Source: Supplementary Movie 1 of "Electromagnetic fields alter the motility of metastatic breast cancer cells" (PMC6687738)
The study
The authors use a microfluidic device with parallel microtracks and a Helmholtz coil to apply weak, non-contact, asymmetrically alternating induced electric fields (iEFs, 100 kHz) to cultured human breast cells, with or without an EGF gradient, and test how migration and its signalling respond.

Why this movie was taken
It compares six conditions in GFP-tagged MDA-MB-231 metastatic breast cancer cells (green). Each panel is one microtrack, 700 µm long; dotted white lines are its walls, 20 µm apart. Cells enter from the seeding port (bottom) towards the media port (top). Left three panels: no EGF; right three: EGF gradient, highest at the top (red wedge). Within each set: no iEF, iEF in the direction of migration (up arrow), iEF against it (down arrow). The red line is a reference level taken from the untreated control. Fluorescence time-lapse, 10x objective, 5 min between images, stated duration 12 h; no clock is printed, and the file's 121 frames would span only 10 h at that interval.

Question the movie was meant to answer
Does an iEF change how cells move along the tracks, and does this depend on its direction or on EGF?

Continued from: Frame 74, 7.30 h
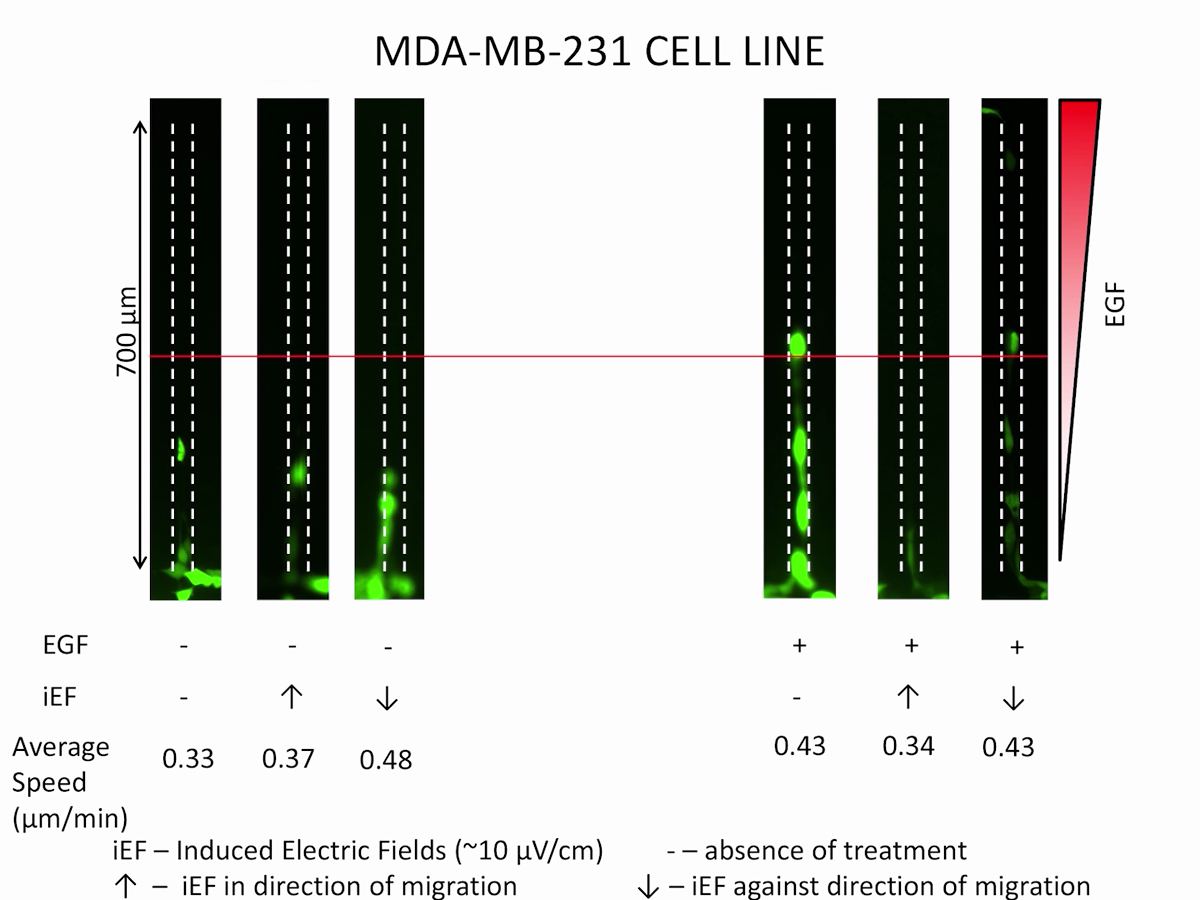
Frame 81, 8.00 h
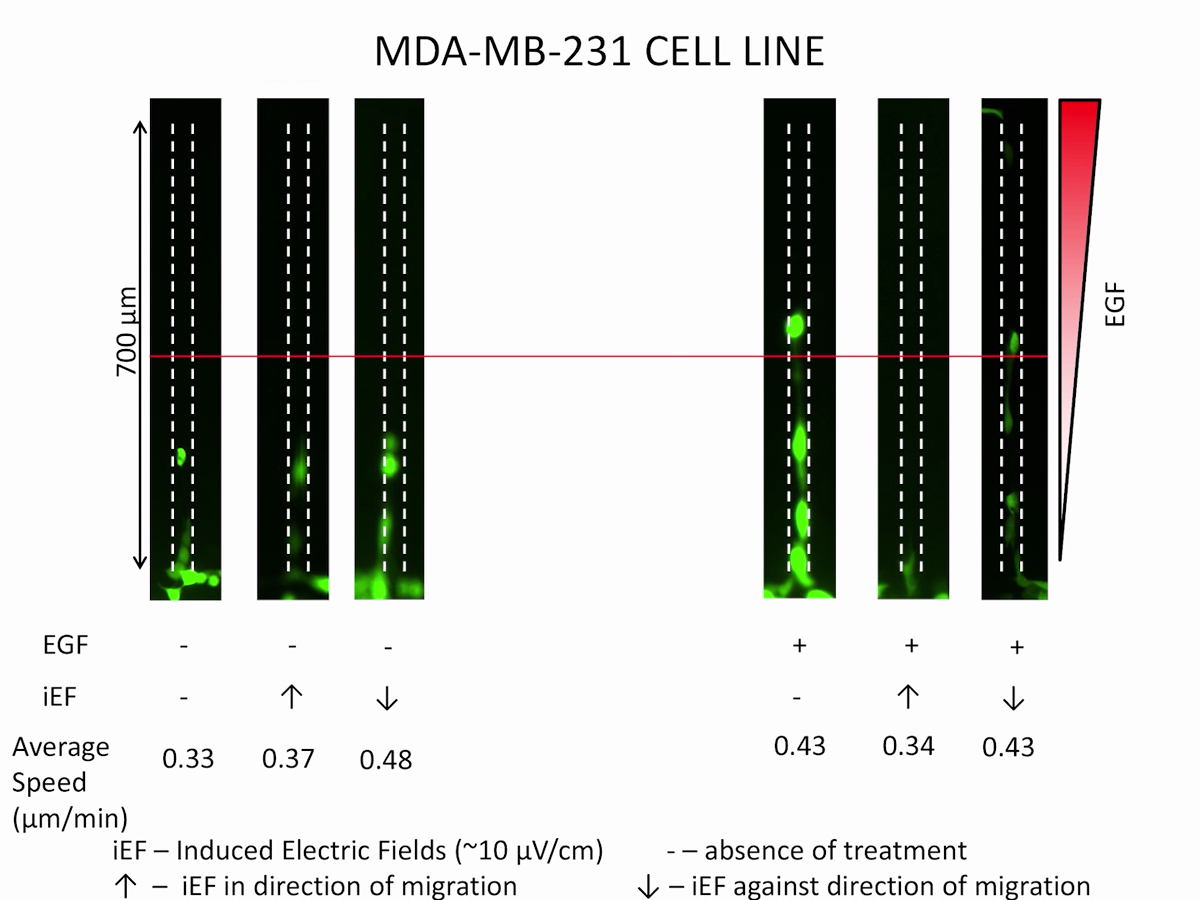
The opposing-field cells without EGF make their fastest run yet. The leader and second cell climb together by roughly 55 and 60 µm, slowly at first and then well above the track's listed average. Their matched advance suggests physical coupling, or a single cell with a two-lobed body. The process behind thins and parts from them, leaving a distinct body near the port, which favours a following cell over a slowly releasing rear.

Elsewhere, polarity often fails to become traction. The untreated leader rounds up and slips back about 10 µm, while the upward-field cell lengthens and dims without net ascent. With EGF alone, the upper cell gains another 30 µm, but the front follower stalls and the next slips back slightly, so the gradient still does not move all cells alike. With EGF and the upward field, the thin cell again withdraws, by roughly 30–35 µm. Under EGF and the opposing field, the reference-line cell stays put, but the dim spindle climbs another 30 µm, front and rear together, so it matches the upper EGF-alone cell. An opposing-field benefit without EGF is now plausible, but rests on one file of cells.

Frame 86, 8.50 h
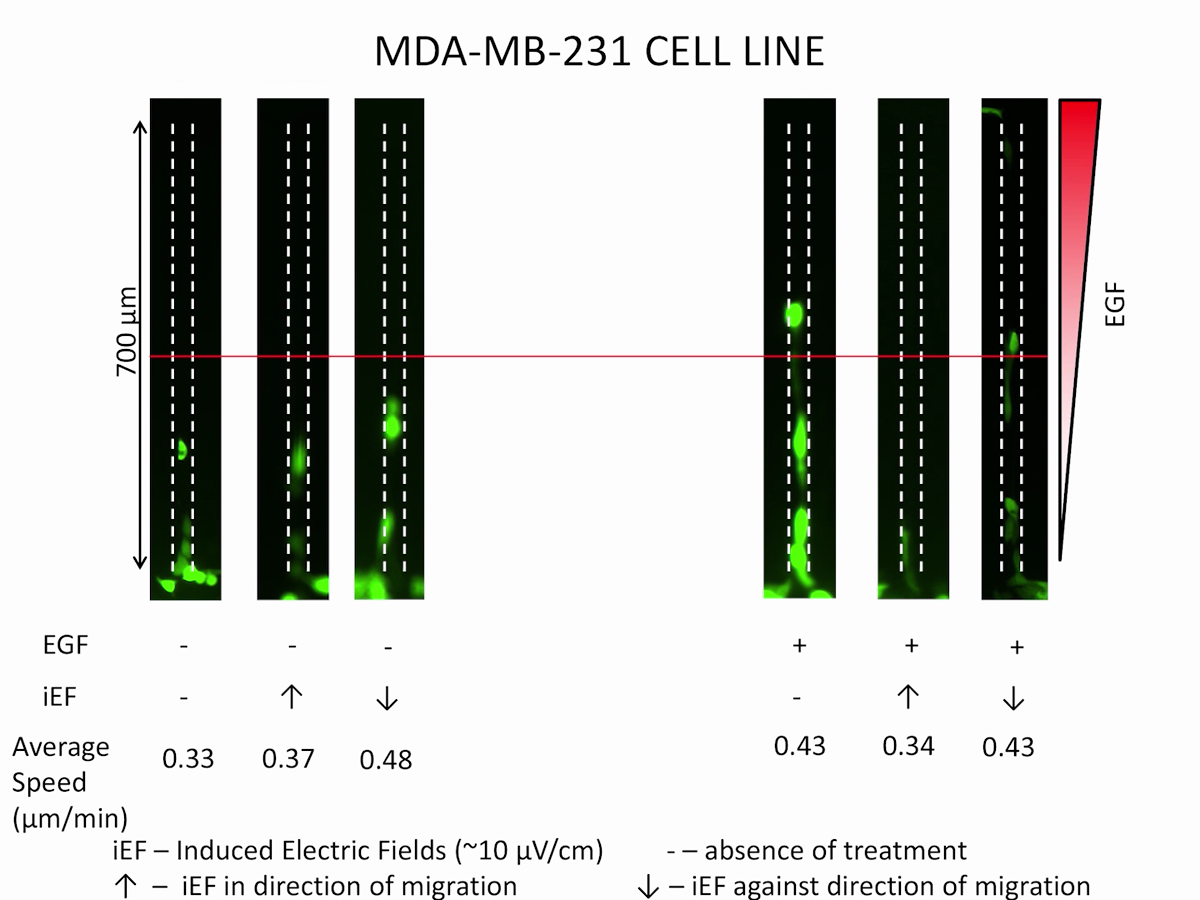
The fast run under the opposing field without EGF has become sustained. The bright body and the dimmer lobe ahead climb together by another 55–60 µm, about 2 µm/min, roughly four times this track's listed average. Midway they merge into one teardrop, then the front lobe stands out again. This could be one cell extending its front and pulling its body up, or two tightly coupled cells. The follower near the port stays put, so the fast pair shares its track and field with a stalled cell. The field alone therefore does not explain the burst.

With EGF and the opposing field, the dim spindle stretches: its front gains about 45 µm, its rear about 20 µm, and its thin tip now overlaps the faint tail of the stalled reference-line cell. With EGF alone, the upper cell slows to about 15–20 µm. The front follower stalls and its link to the cell below thins, while that lower cell settles against the one at the mouth. Under the upward field without EGF, the cell gains about 15 µm. With EGF and the upward field, the thin cell re-extends roughly 35 µm, repeating a cycle that has so far won little lasting ground. The untreated leader recovers about 10 µm.

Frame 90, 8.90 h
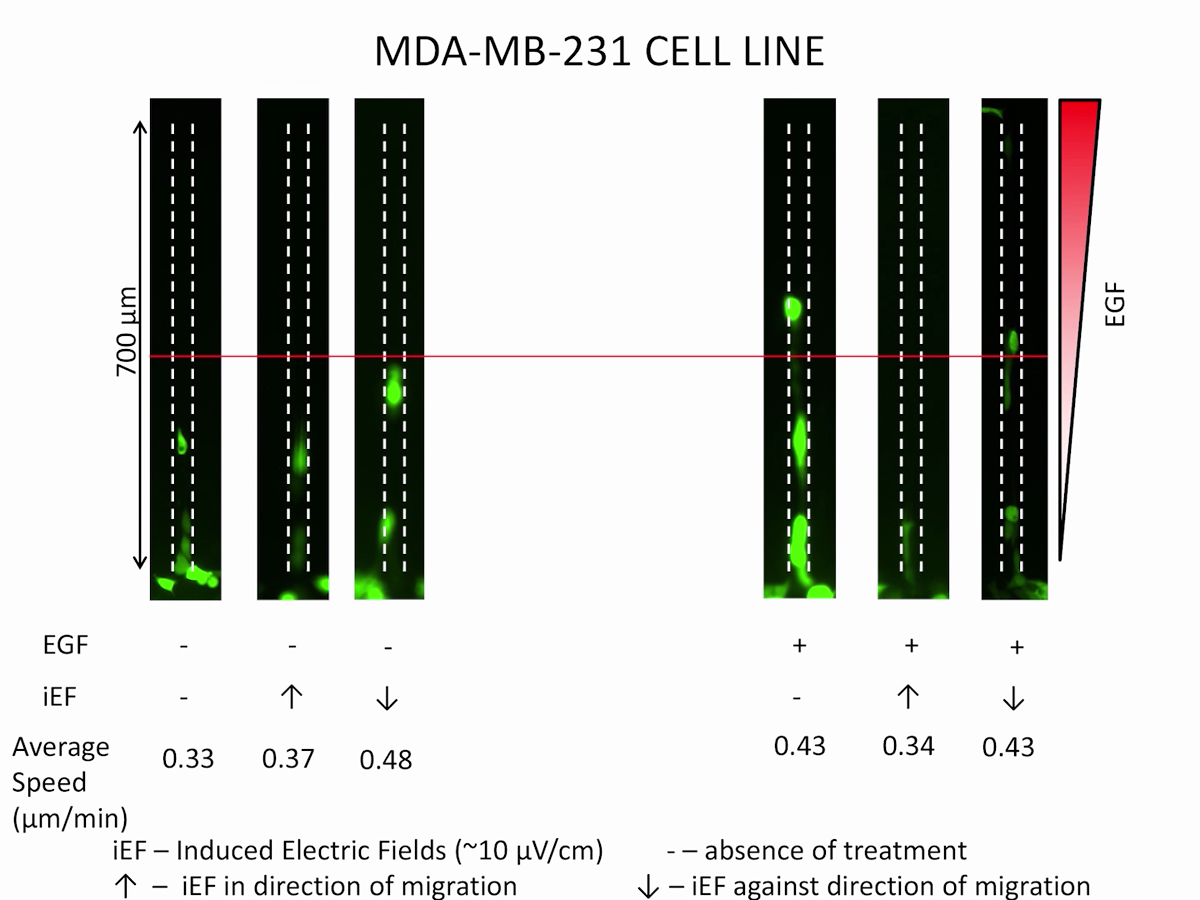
The fast run under the opposing field without EGF continues. The bright body climbs another 55–60 µm without pausing, slightly faster at the end (just over 2 µm/min), bringing its front lobe close to the reference line. It keeps its compact shape and leaves no long tail, so its rear is probably releasing as quickly as its front advances. The two lobes stay about 30 µm apart, consistent with one polarised cell or two tightly coupled cells. The follower rounds slightly but stays put, so the response remains selective.

With EGF alone, the upper cell slows to about 10 µm and the front follower stalls. The cell below draws its front back about 10–15 µm, thinning the link between them and suggesting that its front lost its hold.

With EGF and the opposing field, the dim spindle keeps climbing by about 15–20 µm along the wall opposite the reference-line cell, its thin front now lying beside that cell, which does not move. What looks like the stalled cell's tail is therefore mostly a second cell. Below them, a cell rounds and slips back about 15 µm. With EGF and the upward field, the thin cell's front gains about 10–15 µm; the untreated leader gains about 10 µm.

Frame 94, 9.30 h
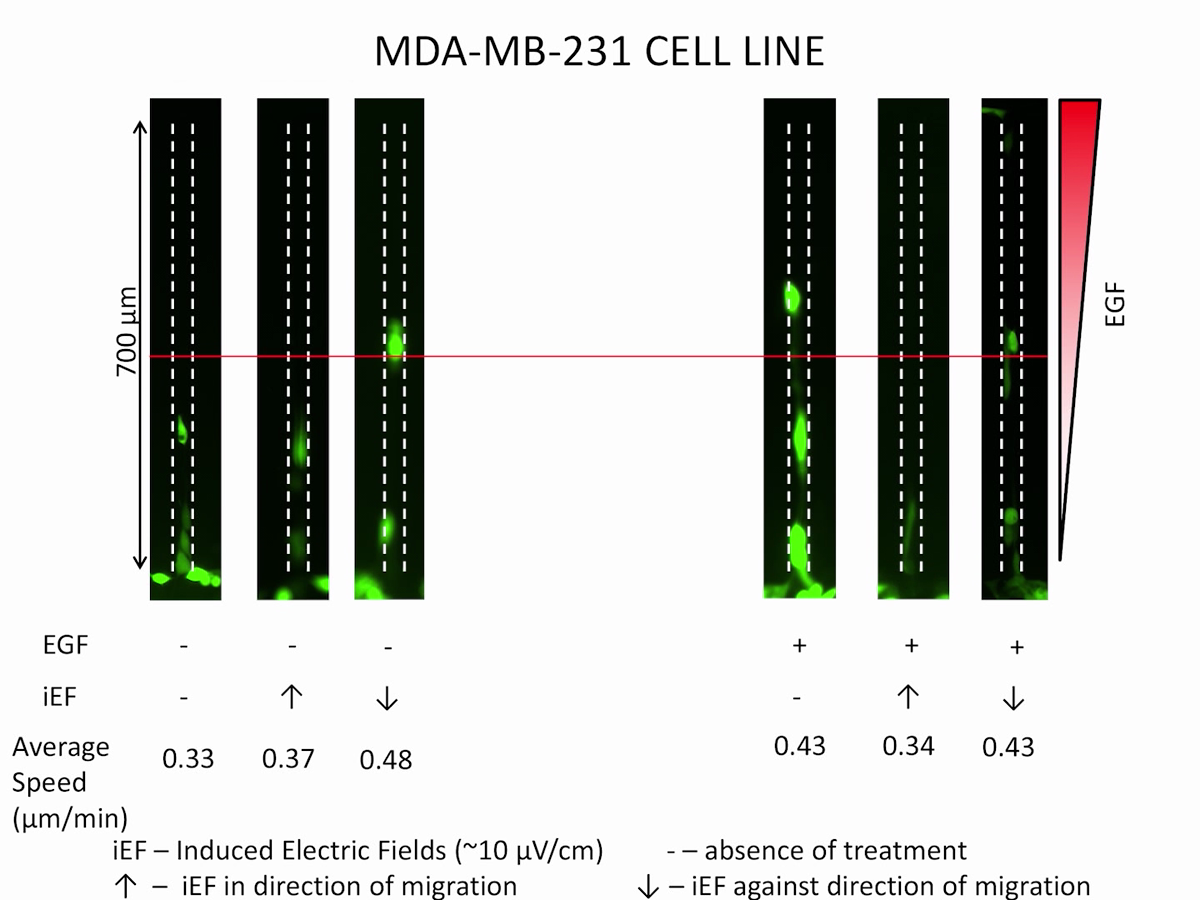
The fast run under the opposing field without EGF speeds up further. The bright body and its front lobe climb about 70 µm together, fastest at first and then at a steady 2.5–3.5 µm/min, several times the track's listed average, and the body crosses the reference line. In other work this line crawls at roughly 0.3–0.8 µm/min on open, coated surfaces (PMC11806051), so the run is unusual. The body stays compact and tailless, so its rear still releases as quickly as its front advances. Melanoma cells in microchannels speed up when they lose adhesion and move by blebbing (PMC8423822), but the GFP cannot show that here. Passive drift of a loosely attached cell is also possible. The follower slips back slightly, so any flow would have to spare adherent cells.

With EGF alone, the upper cell gains about 15–20 µm, while the lowest cell draws its front back another 10–15 µm. The untreated leader gains about 20 µm and the upward-field cell about 15 µm. With EGF and the upward field, the thin cell's front and rear both rise about 25–30 µm, so the whole cell is now climbing rather than only stretching. With EGF and the opposing field, the dim spindle's rear gains about 20 µm as it slides beside the stalled reference-line cell.

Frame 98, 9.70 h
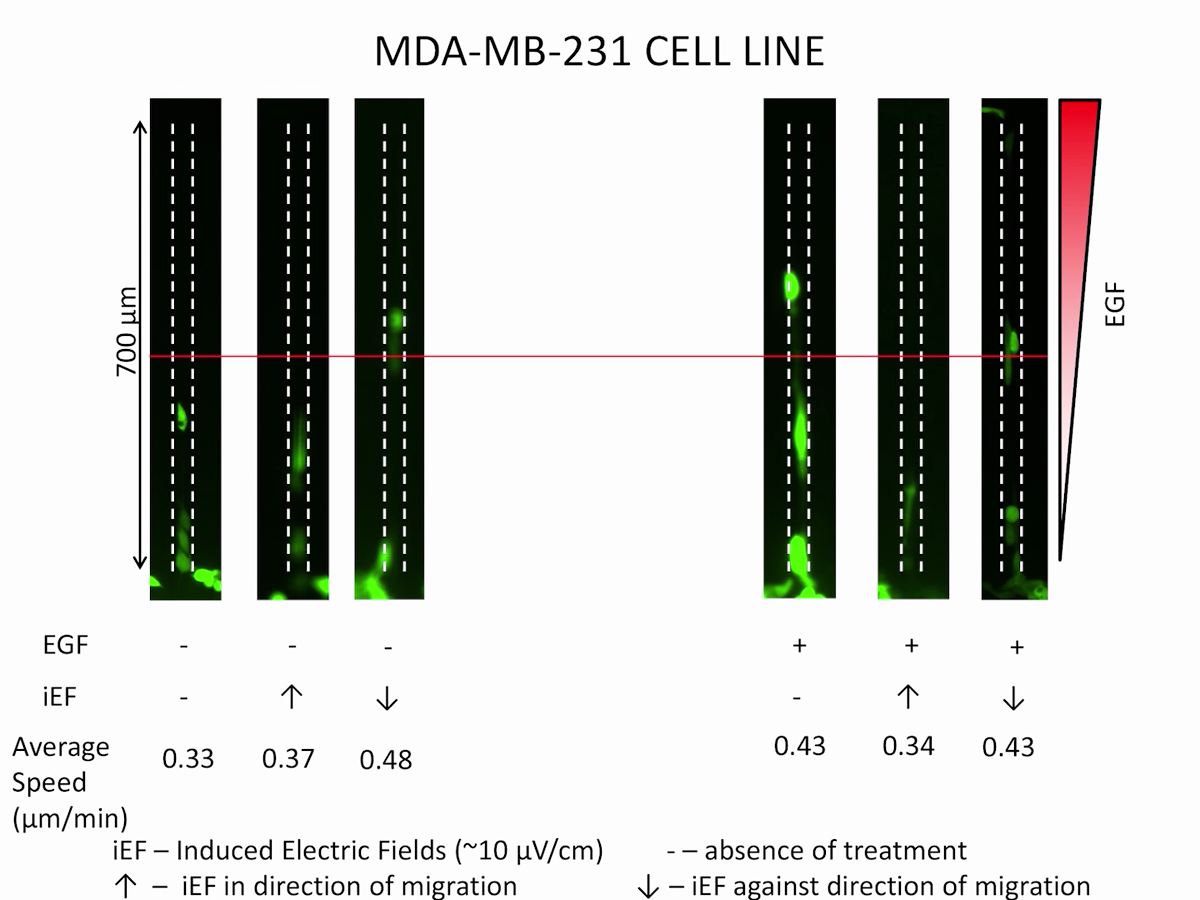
The fast run under the opposing field without EGF ends when the bright cell ruptures. Within one imaging interval (5–6 min) its body disappears and a dim column of GFP fills the track for about 150–200 µm on both sides, then fades over the rest of this period. Soluble GFP would do this after escaping through a broken membrane and diffusing away; a cell that merely detached, left focus or bleached would not. The column spreads both ways, rather more toward the port, which argues against a strong upward flow having carried the cell. The lobe ahead stops but keeps its own GFP, so it is probably a separate sealed body, perhaps a second cell, that the bright cell pushed or was attached to. The follower slips about 40 µm toward the port, starting around the time of the rupture; any link is a guess.

With EGF and the opposing field, the dim spindle squeezes past the stalled reference-line cell along the opposite wall: its tip emerges above while its rear gains about 20 µm. With EGF and the upward field, the thin cell rises about 30 µm, front and rear alike, its tip rounding up. The upper cell with EGF alone and the untreated leader each gain about 15–25 µm, the lowest EGF-alone cell draws back further, and the upward-field cell without EGF lengthens without clear net ascent.

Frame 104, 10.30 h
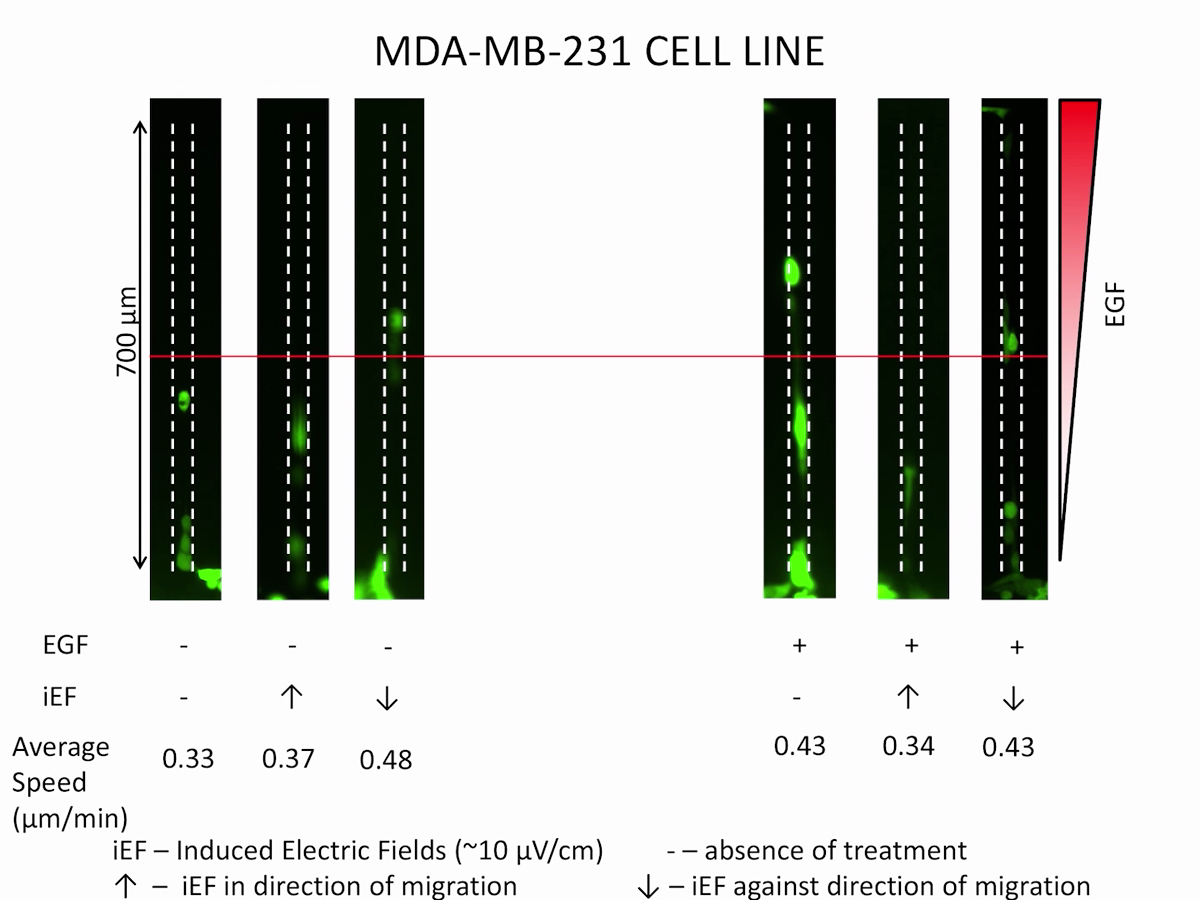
The cells still advancing do so at ordinary crawling speeds, while the remnant of the fast run under the opposing field without EGF has stopped completely. Its dim lobe holds position for over half an hour after moving at 2.5–3.5 µm/min, so its motion depended on the bright cell that burst. It keeps its brightness, so its membrane is still closed; it may be a paused, dying or inert cell that was being pushed. The faint debris behind it does not recover. The follower sinks back into the cells at the port.

With EGF and the opposing field, the dim spindle continues past the stalled reference-line cell: its tip gains about 40 µm above that cell and its rear about 35 µm below. A stalled neighbour therefore does not plug this track. With EGF and the upward field, the thin cell rises another 30–35 µm, front and rear together.

The untreated leader climbs about 25 µm and rounds up, matching the roughly 20–25 µm gained by the upper EGF-alone cell. That cell lets go of a small bead of its tail, which stays behind, consistent with membrane left at a site that did not release. Under the upward field without EGF, the cell shortens as its body moves up about 30 µm, consistent with contraction drawing the rear forward.

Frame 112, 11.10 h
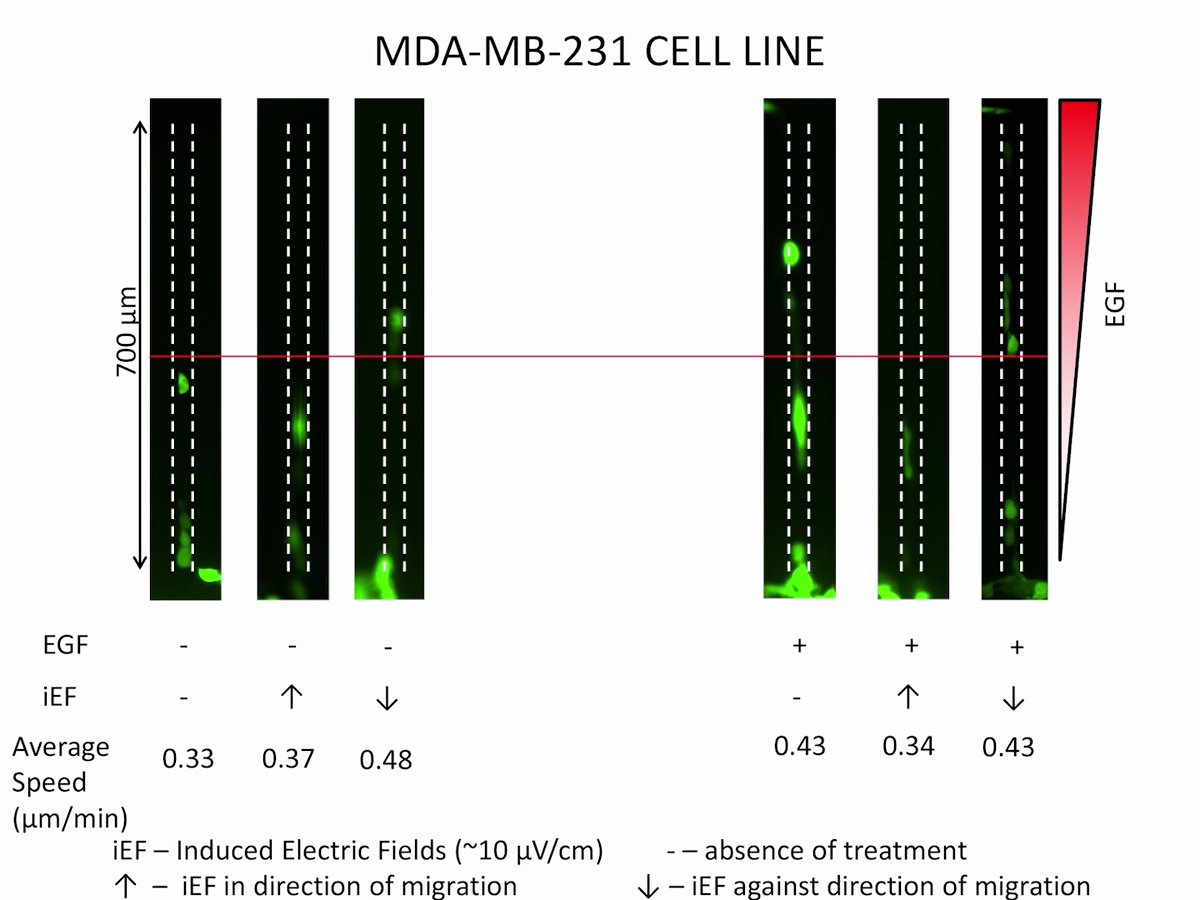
Under EGF with the upward field, the thin cell climbs faster still. Its front gains about 60 µm and its rear about 40–50 µm, so the cell lengthens slightly as it rises. Front and rear advancing together fit a front that now adheres well enough for contraction to bring up the body, although neither adhesion nor myosin is visible.

With EGF and the opposing field, the dim spindle clears the reference-line cell. Its front rises about 35 µm and its rear about 50 µm, leaving a dark gap above the stalled body. The two cells are thus distinct, and one has overtaken the other by sliding along the opposite wall. Both share the same field and nearly the same position in the gradient, so the difference between them must lie in the cells themselves, probably in polarity or adhesion.

The untreated leader and the upper EGF-alone cell both climb about 25–30 µm, so EGF still gives no clear advantage between them. With EGF alone, the front follower stalls and the cell at the mouth shrinks to a small rounded bulge. Under the upward field without EGF, the leader gains only about 15 µm. The opposing-field lobe without EGF remains motionless and undimmed.

